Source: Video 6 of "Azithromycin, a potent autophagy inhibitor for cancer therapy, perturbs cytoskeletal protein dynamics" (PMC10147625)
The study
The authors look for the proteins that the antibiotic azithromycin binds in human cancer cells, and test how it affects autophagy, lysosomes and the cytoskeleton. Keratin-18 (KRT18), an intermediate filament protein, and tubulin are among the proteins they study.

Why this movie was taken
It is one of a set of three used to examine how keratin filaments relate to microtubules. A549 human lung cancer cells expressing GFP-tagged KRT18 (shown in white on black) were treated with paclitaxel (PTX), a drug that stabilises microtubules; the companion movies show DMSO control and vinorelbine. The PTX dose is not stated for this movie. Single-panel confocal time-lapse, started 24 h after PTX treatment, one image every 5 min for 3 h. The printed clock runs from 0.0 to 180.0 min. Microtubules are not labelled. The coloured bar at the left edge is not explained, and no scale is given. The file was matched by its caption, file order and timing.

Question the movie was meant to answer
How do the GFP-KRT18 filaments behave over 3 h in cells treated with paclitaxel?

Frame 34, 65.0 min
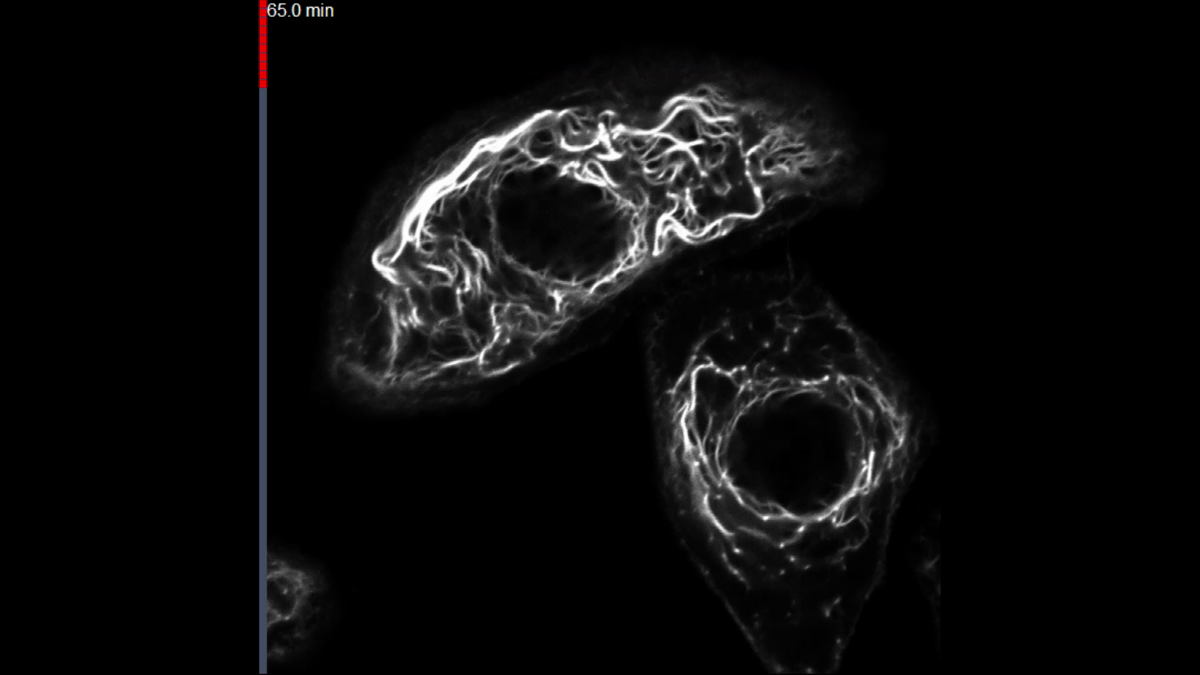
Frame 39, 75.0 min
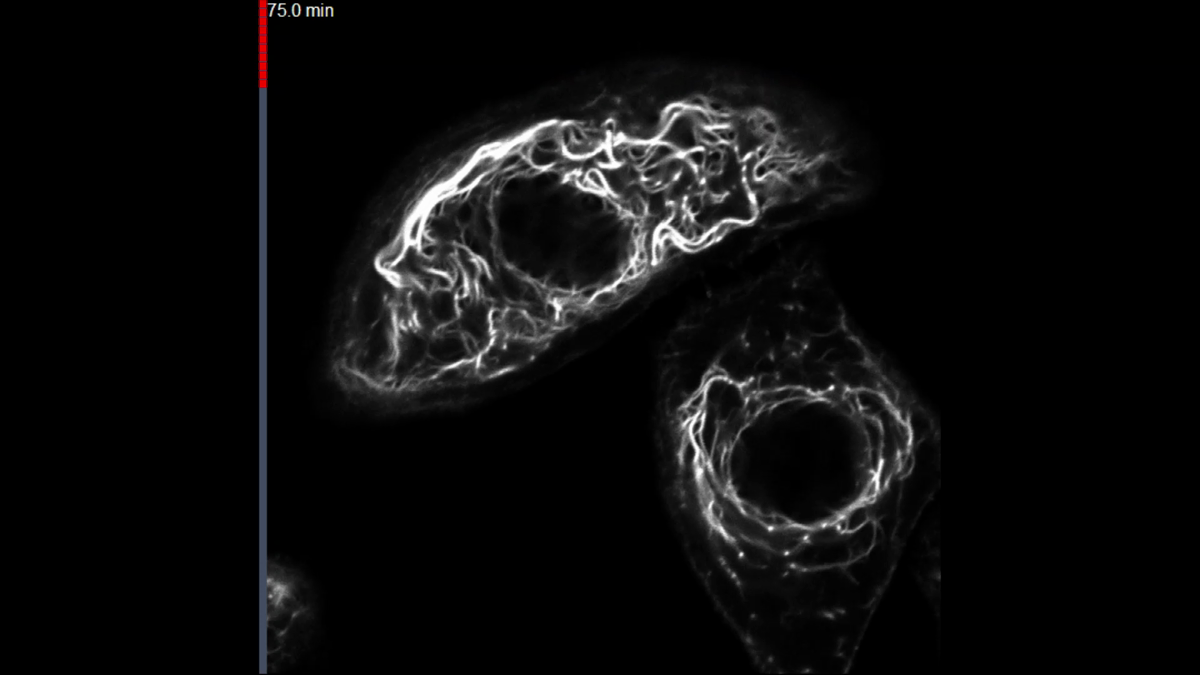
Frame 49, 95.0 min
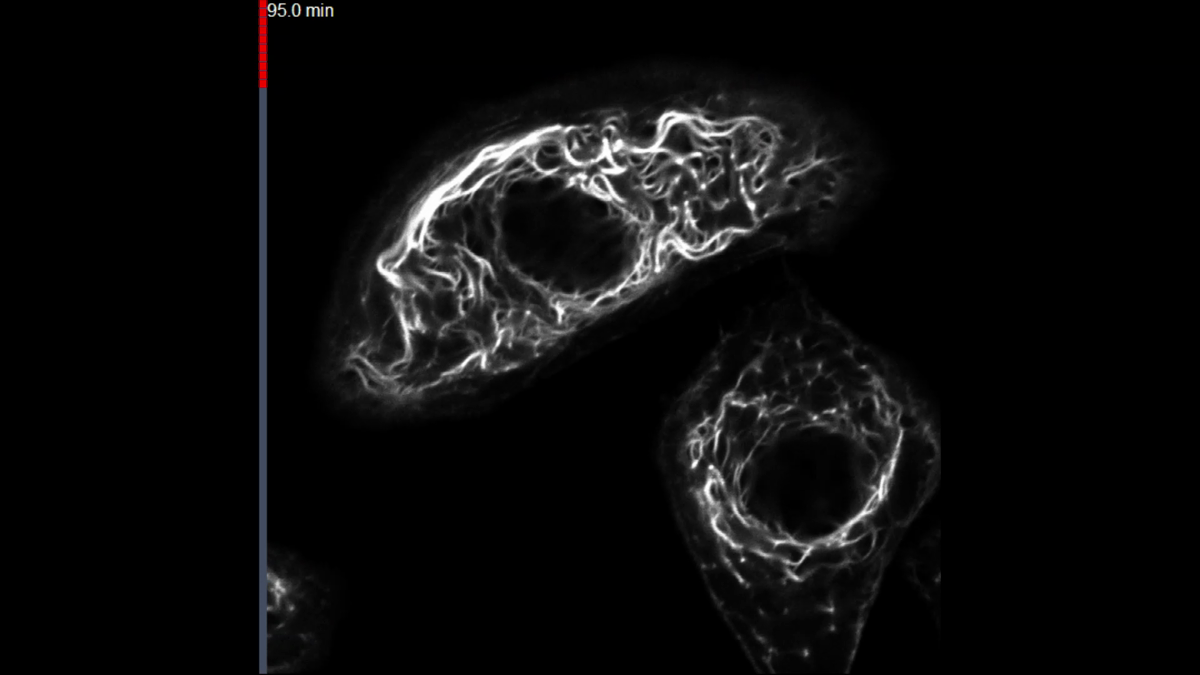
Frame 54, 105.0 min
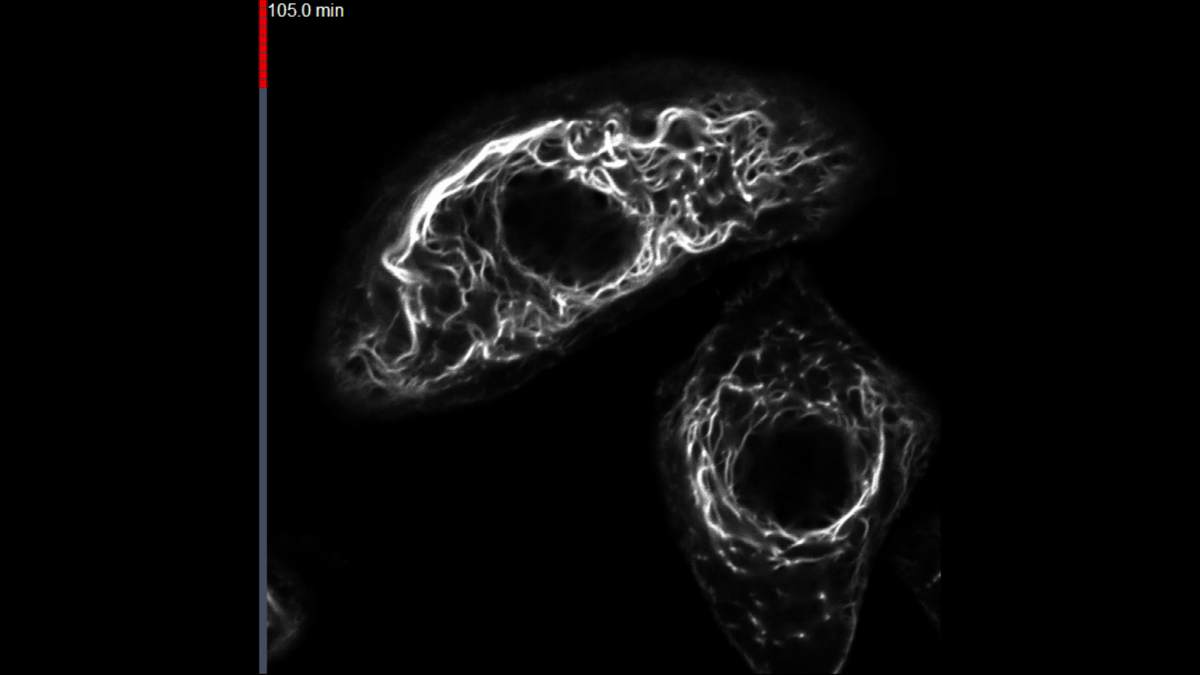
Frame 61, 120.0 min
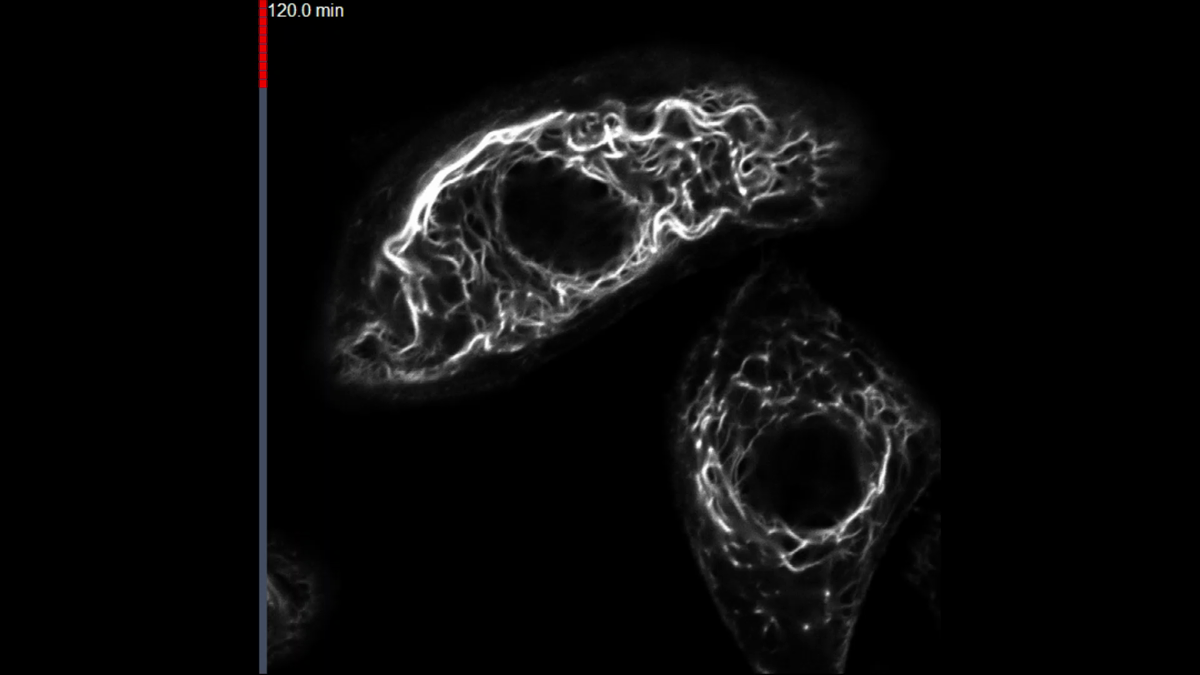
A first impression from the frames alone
A multi-stranded keratin arch forms and becomes a lasting wavy train instead of relaxing. Seen: a gently curved margin bundle bows into an arch around 55-65 min; nested strands keep the bend and the bundle is clearly wavy to 180 min, while the flank cable of the same cell stays smooth. Inference: a bundle compressed inside an elastic cytoplasm buckles with a preferred wavelength, and paclitaxel-stabilised microtubule bundles might act as stiff struts or as a template. Persistence for about 2 h suggests sustained load or bends fixed by crosslinking. Keratin growing between two fixed ends could buckle without any contraction.

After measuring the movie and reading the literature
One wavy keratin arch: assembled rather than buckled?
In one of two clearly visible paclitaxel-treated cells, a wavy keratin arch appears in about 15 minutes and lasts two hours; the images favour faint filaments from the cell edge joining an already tilted bundle over a continuous cable buckling, but the cause is untested.

Keratin filaments normally form near the cell edge, move inward and bundle. The first reader saw a margin cable in a paclitaxel-treated A549 cell bow at 55-65 min and stay wavy, and proposed buckling. The tests that would settle the cause (z-stack, marked keratin, labelled actin and microtubules, repeat events) cannot be run on this movie.

What is seen. One arch forms, in one of two clearly visible cells. It is multi-stranded, appears at about 55-65 min and persists to 180 min. It does not follow the smooth cell edge. Drift was corrected and the flank showed no abrupt change in brightness or sharpness. Nothing matching was seen in sampled frames of four other movies.

Where it comes from. Before 50 min there is no visible continuous cable in this plane: a bright bundle rises obliquely to a tip, with short stubs to its right. The weakest point between them was 36-58 grey levels at 0-45 min, then 122, 108 and 169 at 55, 60 and 65 min; the continuous flank cable read 222-252. Faint outer filaments move inward and become the outer strand. I favour accretion onto an already bent bundle, at about 60%.

What speaks against this. The arch-window signal rises 70% from 30 to 90 min, but it was 61 at 0 min and 62 at 180 min, so net gain is not shown. Normalised to its dimmer end, the gap at 0 and 10 min is no deeper than in many later frames. The inner strand also rose outward by about 10 pixels. A bundle entering the focal plane (about 18%) and true buckling (about 17%) remain open.

Later behaviour. Span and contour fluctuate (68-83 and 93-104 pixels) without a steady trend, so sustained compression is not established, and two crests at most give no wavelength. Patterns persist more in paclitaxel than in DMSO, but at 120 min vinorelbine is higher than paclitaxel.

Context. The paper already states that paclitaxel suppresses keratin movement and shows thick curved bundles with both paclitaxel and vinorelbine, so stabilised microtubules are not needed for waviness in general. Peripheral assembly, inward transport and bundling are described in PMC4805305 and PMC7067805. What remains is one new example of a known kind; the role of microtubules is untested.

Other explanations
1. Buckling of one continuous bundle under compression, with a preferred wavelength (about 17% as main cause). For: inner strand rises outward at 50-65 min; contour/span ratio is higher after 115 min than at 80-105 min. Against: visible bundle tip and dim gap before 50 min. Only one or two crests, and the second is replaced by another strand at about 145-150 min, so no wavelength can be measured.

2. A bundle moving into the focal section (about 18%). For: single plane; would also explain the gap and the dip and recovery of window signal. Against: strands are seen moving sideways, and flank sharpness does not jump, though that tests the flank rather than the arch.

3. Growth between fixed ends (about 5%; overlaps with the favoured reading). For: contour rose from 93-98 at 80-90 min to 100-104 at 115-130 min. Against: it then returned to 97-99.

4. The arch following the membrane: rejected by eye in 10 frames.

5. Microtubule template or strut: untestable, no label. Thick wavy bundles also occur with vinorelbine, where GFP-tubulin in A549 looks diffuse and polymerised tubulin falls in SW13 cells, so stabilised microtubules are not required for waviness in general.

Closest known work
Nearest opened: PMC4805305. Its introduction describes peripheral nucleation, end-on integration into the peripheral network, actin-dependent inward transport and maturation into thicker bundles. Same route as proposed here; differs in being a plectin-depletion study in A431 cells, and the passages read show no wavy arch.
PMC7067805 (opened): keratinocytes; filaments nucleate peripherally, move inward, integrate and bundle. Same process; no paclitaxel, no arch.
PMC7924876 (opened): HaCaT with latrunculin and/or nocodazole; network compacts into thick bundles, and stretched radial filaments lose waviness. Differs in drug and direction.
PMC9490347 (not opened, abstract only): elastic model of bundle buckling.
A 2014 study of keratin bundle buckling in living cells (Nolting and colleagues) is recalled from memory; two searches did not find it, so buckling of keratin bundles may well be already published. PMC3160578 was not in the open collection. Search 22 showed no paper on keratin waviness under paclitaxel.
What is left as new: one example of a bent multi-strand bundle forming and lasting about 2 h under paclitaxel.

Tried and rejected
Phase correlation failed on a library option; redone with plain cross-correlation. The waypoint path trace snapped to inconsistent endpoints and cut corners (ratio 1.20-1.42); not used. The ridge trace replaced it, failed frames excluded. A claim of 5% late shortening was dropped, because 95 and 105 min gave spans of 82-83 px. The 70% signal gain is not used as main evidence, because the window starts at 61 and ends at 62. The patch comparison reverses between paclitaxel and vinorelbine at 120 min and is confounded by brightness, saturation (3.5% in DMSO, 0.5% in paclitaxel), cell movement and one field each.

